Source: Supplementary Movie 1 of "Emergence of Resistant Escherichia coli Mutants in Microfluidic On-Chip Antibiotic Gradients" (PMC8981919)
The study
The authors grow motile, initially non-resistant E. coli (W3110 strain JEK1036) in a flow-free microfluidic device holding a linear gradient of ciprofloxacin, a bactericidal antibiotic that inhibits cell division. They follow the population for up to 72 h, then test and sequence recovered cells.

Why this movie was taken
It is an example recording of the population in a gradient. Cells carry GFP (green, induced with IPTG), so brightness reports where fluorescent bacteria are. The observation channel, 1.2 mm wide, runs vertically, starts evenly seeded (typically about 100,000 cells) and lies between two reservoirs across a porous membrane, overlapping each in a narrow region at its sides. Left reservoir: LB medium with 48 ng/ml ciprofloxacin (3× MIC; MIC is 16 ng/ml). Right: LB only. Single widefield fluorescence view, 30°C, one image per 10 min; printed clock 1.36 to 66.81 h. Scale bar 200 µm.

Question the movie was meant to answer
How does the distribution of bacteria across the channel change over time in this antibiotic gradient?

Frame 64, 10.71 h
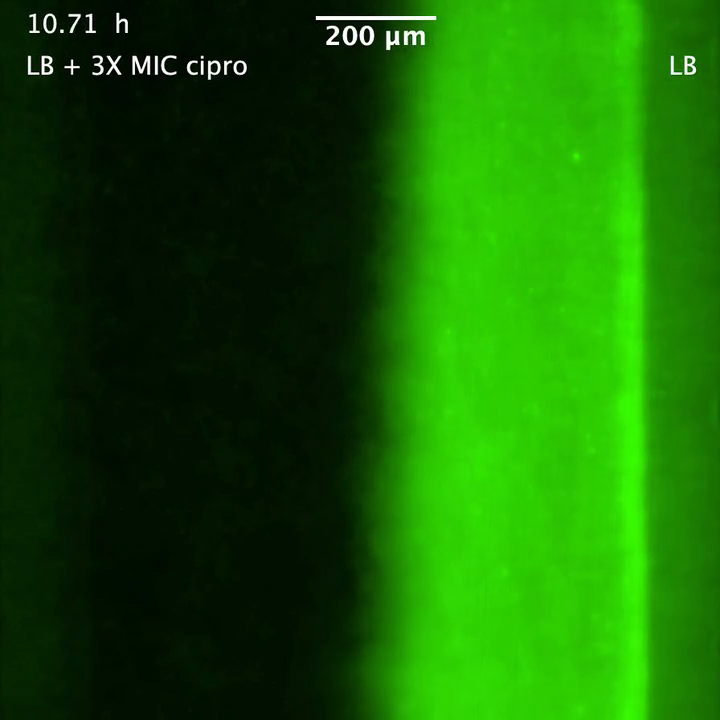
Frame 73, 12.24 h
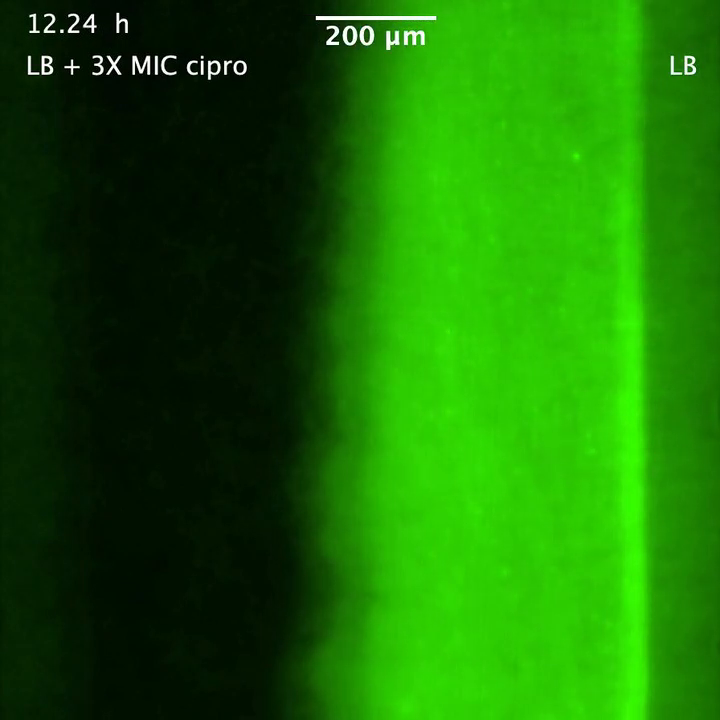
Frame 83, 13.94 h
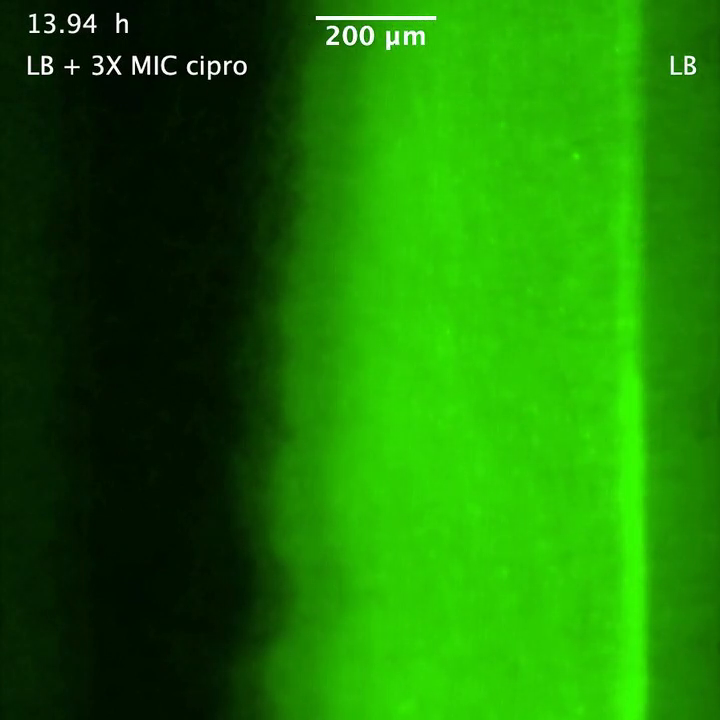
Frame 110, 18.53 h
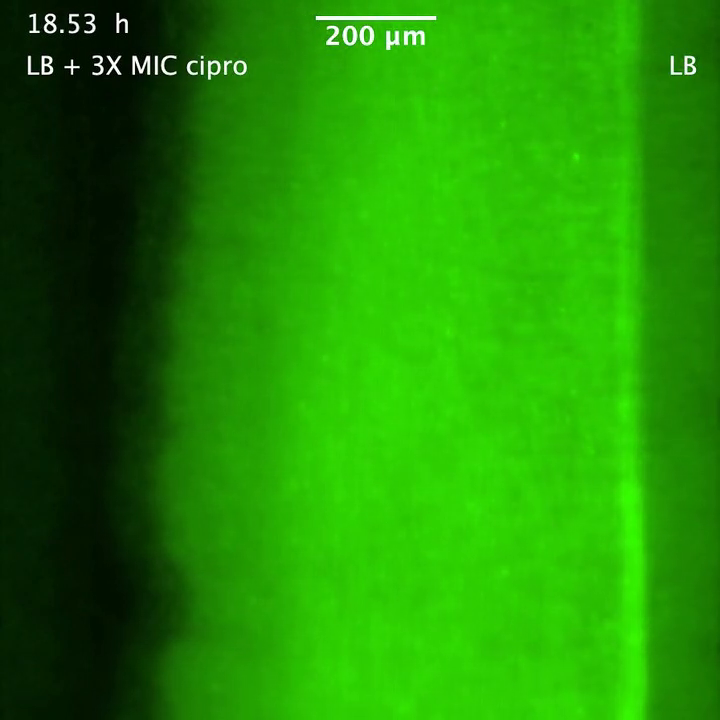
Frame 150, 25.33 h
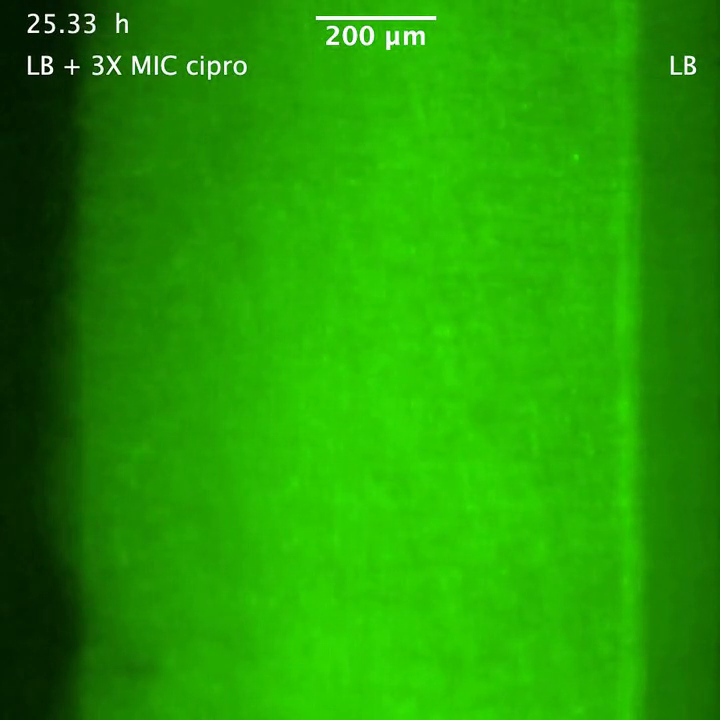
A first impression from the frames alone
A dense front crosses the estimated MIC as one broad front while sparse cells already there stay stalled. Seen: the front passes the place where a linear gradient would reach 16 ng/ml near 9 h along its whole length. It shows no pause there and slows only gradually, from about 60-70 to about 30 µm per hour near the drug-side overlap. The sparse seeded cells ahead gain little GFP after 7-8 h at the same positions. Known: at a fixed dose, ciprofloxacin survival can depend on density and growth state, and SOS-arrested cells can gain mass without dividing. Inference: the outcome may depend on arriving inside a dense population, through drug uptake, nutrient drawdown that slows growth, or filaments, more than on local dose. A weaker real gradient could explain the crossing, but less easily why the sparse cells stall.

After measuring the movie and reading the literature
Growing crowd pushes bacteria past the antibiotic limit
In this movie a dense sheet of bacteria crosses the estimated growth-stopping dose without slowing there, and its texture shows that most of that advance is material pushed across from the low-drug side, while the few cells already beyond the line stop brightening.

What cannot be settled here comes first: drug, nutrients, thickness, division and viability are not measured, and the MIC line is a model line.

The observation holds in this one movie. A dense GFP sheet leaves the low-drug edge at about 4 h, peaks near 70 µm/h at 8.3 h and slows smoothly to about 30 µm/h near the ciprofloxacin overlap. The paper's model puts 16 ng/ml near 840 µm. Six of six bands cross there at 7.3-7.8 h, and a simpler line at 8.3-8.8 h, without a dip. Ahead, sparse cells gain GFP until about 7-8 h, then sit near 15-17 grey levels against about 200. That signal is static and does not follow the front's light, so it is not glare. Near the line the sheet arrives before the stall is complete, so the contrast exists only at higher nominal doses, and the stall hardly varies with dose.

Why no pause? With fixed pattern removed, texture streaks run from the right edge towards the front. At the line, 149 of 149 usable windows move left, and material speed exceeds half of front speed in 53 of 53 band-times (median 0.72). Ahead, 84 of 87 usable windows are still. Known shifts are recovered within 0.1 px, and imported brightness covers 0.71-1.12 of the gain beyond the line. I infer that the front is mostly pushed by biomass made on the sub-MIC, nutrient-near side, so crossing does not require division there.

Against a pure push, 15-40% of the advance is not imported, so some mass gain or tolerance beyond the line is likely. The contrast in local expansion depends on where the line is drawn. In the other movie bulk motion repeats at 5 of 5 times, but that front stalls and the two speeds diverge after about 20 h.

The first reader's inference is thus partly supported: arriving inside a dense population matters, but the plainest reason is mechanical. Uptake, nutrient drawdown and tolerance are untested. Dose matters: uniform 3x drug blocks growth and 6x delays expansion. A 1,000-cell inoculum was only delayed. Early mutants are unlikely, though nobody sequenced the front at 10 h.

The source paper reports the front, its velocity and PIV, and attributes the expansion to density-dependent tolerance. I did not find the partition at the MIC line. A drug tracer with single-cell growth and viability on both sides, nutrients equalised, would decide.

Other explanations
1. Density-dependent tolerance or drug sheltering as main cause (first reader; the authors' discussion). For: 15-40% of the advance is not imported, and sparse cells stall where the sheet continues. Against as main motor: most of the advance is imported. No drug or tolerance measurement. About 0.5 as contributor.
2. True gradient weaker than modelled. For: no tracer; the gradient is a COMSOL calculation. Against: uniform 3x drug blocks growth and 6x delays expansion to about 20 h. About 0.25 as contributor; it would move the line.
3. Resistant mutants already form the front at 7-10 h. For: 48-h clones show 2-4x MIC, including s1 without drug. Against: all six bands cross px 503 within about 0.5 h, no sectors; gyrA only at 72 h. No early sequencing exists. About 0.07.
4. Sparse stall from poor nutrients in mid-channel. For: early growth is at the edges; the stall is independent of nominal dose. Against: the no-drug control later fills the middle. About 0.25 as contributor.
5. In-place growth or swimming recruitment at the edge as main motor. Against: 149 of 149 usable windows move; 84 of 87 ahead are still. About 0.1.
6. Glare or display artefact. Against: flat sparse level, static texture. About 0.03.

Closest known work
Nearest opened: PMC8981919 (source): same front, velocity, PIV and density-tolerance explanation. What is left as new is only the partition at the MIC line.
PMC10089160 (passages opened): in crowded expanding populations (E. coli colonies, yeast in a microfluidic chamber) growing cells push others mechanically, there from the front growth layer into the bulk; the opposite direction from here, and no drug gradient during growth in the passages read.
PMC13690616 (passages opened): motile E. coli in drug gradients including ciprofloxacin; critical mass and migration duration; swimming cells, not a pushed sheet.
Hol et al. 2016, known only through the source's discussion (not found, not opened): non-resistant E. coli aggregates grew and pushed through a channel into kanamycin, with a critical density.
PMC8536744 (listing only): inoculum size and ciprofloxacin effects on swimming bands.

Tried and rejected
A first motion test without fixed-pattern removal suggested static texture behind the front; fixed texture dominated, and after temporal-median subtraction movement was clear. Shifts over 12 frames exceeded the search range and were discarded. Video_2 line/front ratios above 1 from about 20 h, where threshold edge and material diverge, count against a simple push there and were not used for the share. The strain contrast across the line depends on where the line is drawn, so it is not used as proof. Glare as source of sparse GFP was rejected. Apparent GFP doubling times at fixed positions (0.2-1.4 h) reflect arrival of the edge, not growth. Searches showed no closer paper; they cover titles and abstracts only.

